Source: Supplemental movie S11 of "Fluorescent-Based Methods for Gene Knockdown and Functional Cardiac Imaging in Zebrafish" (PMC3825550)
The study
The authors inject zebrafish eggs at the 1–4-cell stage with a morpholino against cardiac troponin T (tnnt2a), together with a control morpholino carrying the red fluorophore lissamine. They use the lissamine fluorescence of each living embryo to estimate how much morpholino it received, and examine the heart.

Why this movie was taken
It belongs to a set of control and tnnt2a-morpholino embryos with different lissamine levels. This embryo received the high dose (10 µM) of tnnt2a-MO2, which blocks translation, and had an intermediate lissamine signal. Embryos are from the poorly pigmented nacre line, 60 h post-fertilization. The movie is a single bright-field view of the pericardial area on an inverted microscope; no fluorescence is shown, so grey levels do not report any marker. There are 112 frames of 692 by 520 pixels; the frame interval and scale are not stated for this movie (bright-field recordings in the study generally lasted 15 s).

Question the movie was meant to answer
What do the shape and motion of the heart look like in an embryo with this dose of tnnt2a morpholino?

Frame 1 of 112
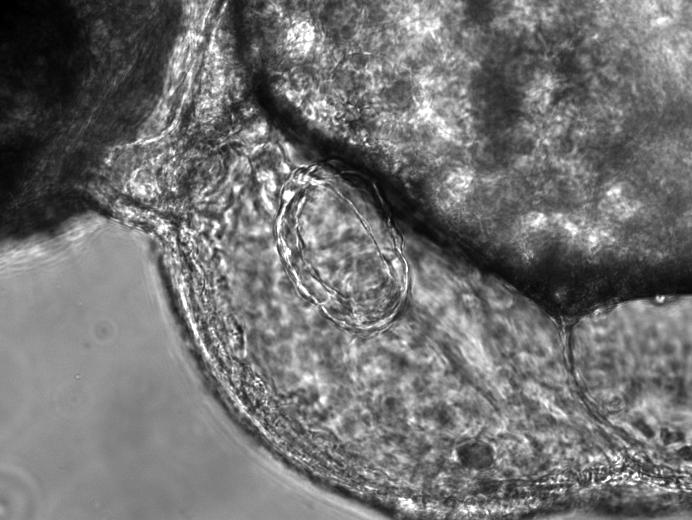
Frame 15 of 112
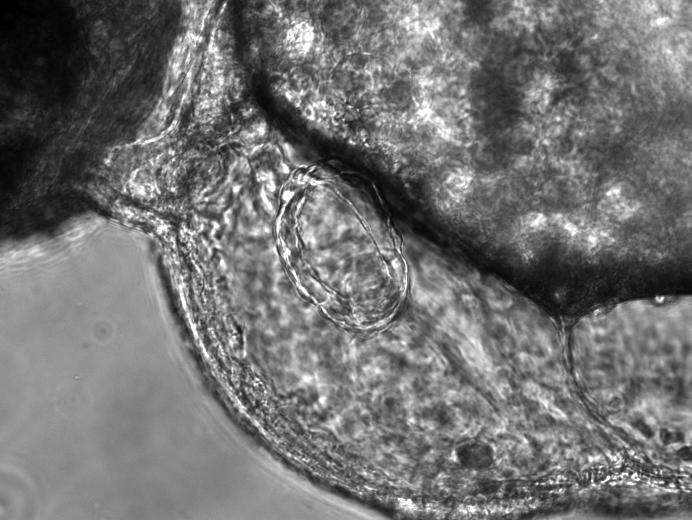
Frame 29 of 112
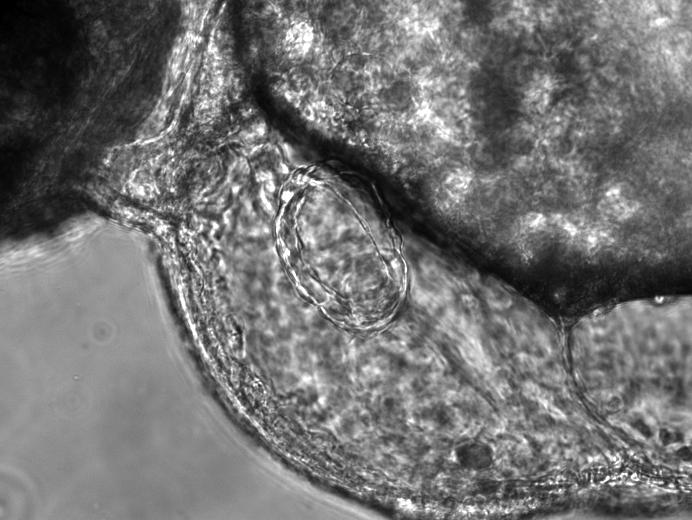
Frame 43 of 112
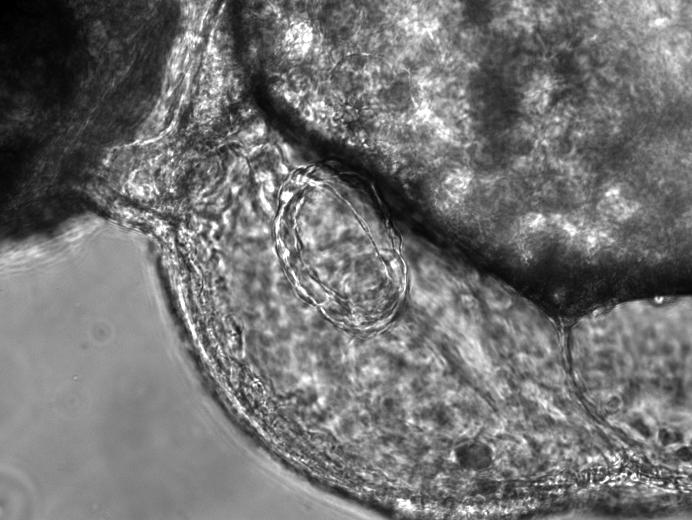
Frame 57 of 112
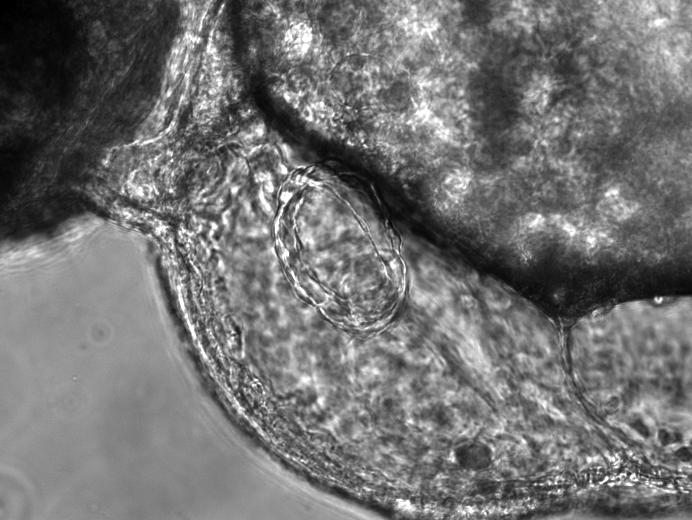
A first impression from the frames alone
A heart that looks silent keeps a sub-pixel rhythm of about eleven frames. In the contact sheets the chamber looks identical throughout. The earlier frame-by-frame measurements recorded in the notes found about ten regular swings of roughly 0.2% of the chamber's width, absent from the yolk and outer pericardial wall. An embryo scored by eye as a complete tnnt2a silent heart could therefore be a near-complete loss in which the pacemaker still fires and a few cardiomyocytes still shorten. If so, the lissamine dose scale has a measurable range below what the eye can see. Residual shortening and a preserved pacemaker are inferences; bright-field shows neither sarcomeres nor calcium.

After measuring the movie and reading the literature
Fish hearts labelled non-beating still move rhythmically
In three of three movies of zebrafish embryos whose hearts the authors called non-beating after a heart-muscle protein was blocked, the heart still moves in a regular rhythm about a tenth of a pixel or less in size; whether its muscle cells are shortening is untested.

Three hearts were filmed and labelled non-beating in this study. All three move rhythmically. What is missing is a truly arrested heart filmed the same way, so cause and mechanism stay untested.

Cardiac troponin T is needed for heart muscle to shorten. This embryo received a high dose of a tnnt2a translation blocker and is called non-beating in the Fig. S2 legend. By eye that is fair. Gradient-based tracking finds a rhythm of 10.22 cycles in 112 frames, every interval between 10.6 and 11.3 frames, with rms amplitude 0.049 px against a floor of 0.005 px. Known motion injected into yolk was recovered, about 20-25% low. When every tissue box chose its own best frequency, none of 14 distant boxes came near the heart. Drift and codec pulsing are excluded.

S12, and S6 with a different morpholino, show the same kind of rhythm at 12.7 and 12.9 frames per cycle, again strongest in the heart. S6 has few distant boxes for comparison.

The first reader's picture needs correcting. The wall swings locally by about 0.15% of the width, but opposite walls mostly move together and the width changes by only about 0.045%. Net change in radius or area is not separable from control boxes. In S11 tissue beside the chamber shares the rhythm. So the heart sways and shears; squeezing is not shown. It is not simply carried: about half the motion power in S11 survives an affine fit, and local strain exceeds nearly all distant tissue in 71-76% of heart windows in all three. Overlapping layers could exaggerate this, and one small contracting region could drag the rest.

A residual heartbeat after incomplete knockdown is the best explanation, about 80%. At the Methods' roughly 20 frames per second, S11 runs near 109 per minute and control S7 near 130. The paper's Fig. 3e gives about 130 for controls and 108 for mildly affected morphants, so the rate is cardiac. Slower rhythm also fits calcium data from tnnt2a morphants, and calcium waves persist in arrested mutants.

The paper states the contrary and plots no motion for these embryos; Figs. 1-4 were opened, while Figs. S1 and S2 were available only as legends. The nearest work, a Tnnt2a degron line, blames leftover transcript for visible weak contractility. What is left as new is narrow: in this study, 'non-beating' by eye was not still in 3 of 3 cases. A null mutant, or stopping the rhythm with a myosin inhibitor, would decide the cause.

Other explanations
1. One part contracts and drags the rest (out-of-plane atrium, outflow tract, or a patch at the head-side end). About 40% that the oval chamber is largely passive; a version of residual heartbeat, not exclusive with it. For: sway, walls moving together, strain concentrated at one end, motion also in adjacent tissue. Against: strain spread over the chamber and regional phase differences; overlapping layers in bright field can mimic both.
2. Contraction or shape change that does not need Tnnt2a (paralogues, outflow-tract muscle, calcium-driven shape change). About 12%. For: calcium waves in null hearts. Against: nulls are described as arrested, but nothing I read measured at this scale. A null mutant would decide.
3. Motion passed on from jaw, gut, skeletal muscle or stage. About 5%. Against: head, yolk and body wall lack it.
4. Codec, flicker or pixel locking. About 2%. Against: local, non-integer and movie-specific periods, survives stabilisation.
5. Mislabelled movie. About 3%. Against: S12 and S6 agree, and weak S5 moves by several pixels.

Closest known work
Nearest: PMC10801847 (passages opened). Degrading Tnnt2a-eGFP gives a near-mutant heart with weak contractility, blamed on leftover wild-type mRNA. Same: residual Tnnt2a, residual motion. Differs: weakness was noticed, other method. Left as new: motion in morphants called non-beating.
PMC11118826 (passages opened): tnnt2a morphant hearts 'arrested' yet with slow calcium rhythm; no residual motion in what I read. Cites this source paper.
PMC6918781 (passages opened): calcium waves in 'completely arrested' tnnt2a mutants.
PMC406391 (passages opened): silent heart embryos lack a heartbeat.
PMC6907275 (passages opened): video magnification shows heartbeats the eye misses; not knockdown hearts.
PMC5805275, PMC2291041: search abstracts only.

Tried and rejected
Drift and pixel locking: signal survives stabilisation. Codec keyframes: no frame-difference peak. Choosing the frequency from the heart itself: rechecked with every box free to choose, heart still highest in 3 of 3. A pumping, area-changing beat: not separable from controls. Strict confinement to the chamber wall: rejected in S11, adjacent tissue shares it. Dose-graded amplitude: not testable, one embryo per level, different focus and noise; S6 (high, other morpholino) reads larger than S11 (intermediate) and S12 (high) smaller. S10 as a middle case: whole embryo moves. Folder other3, already in the sandbox, was not analysed.

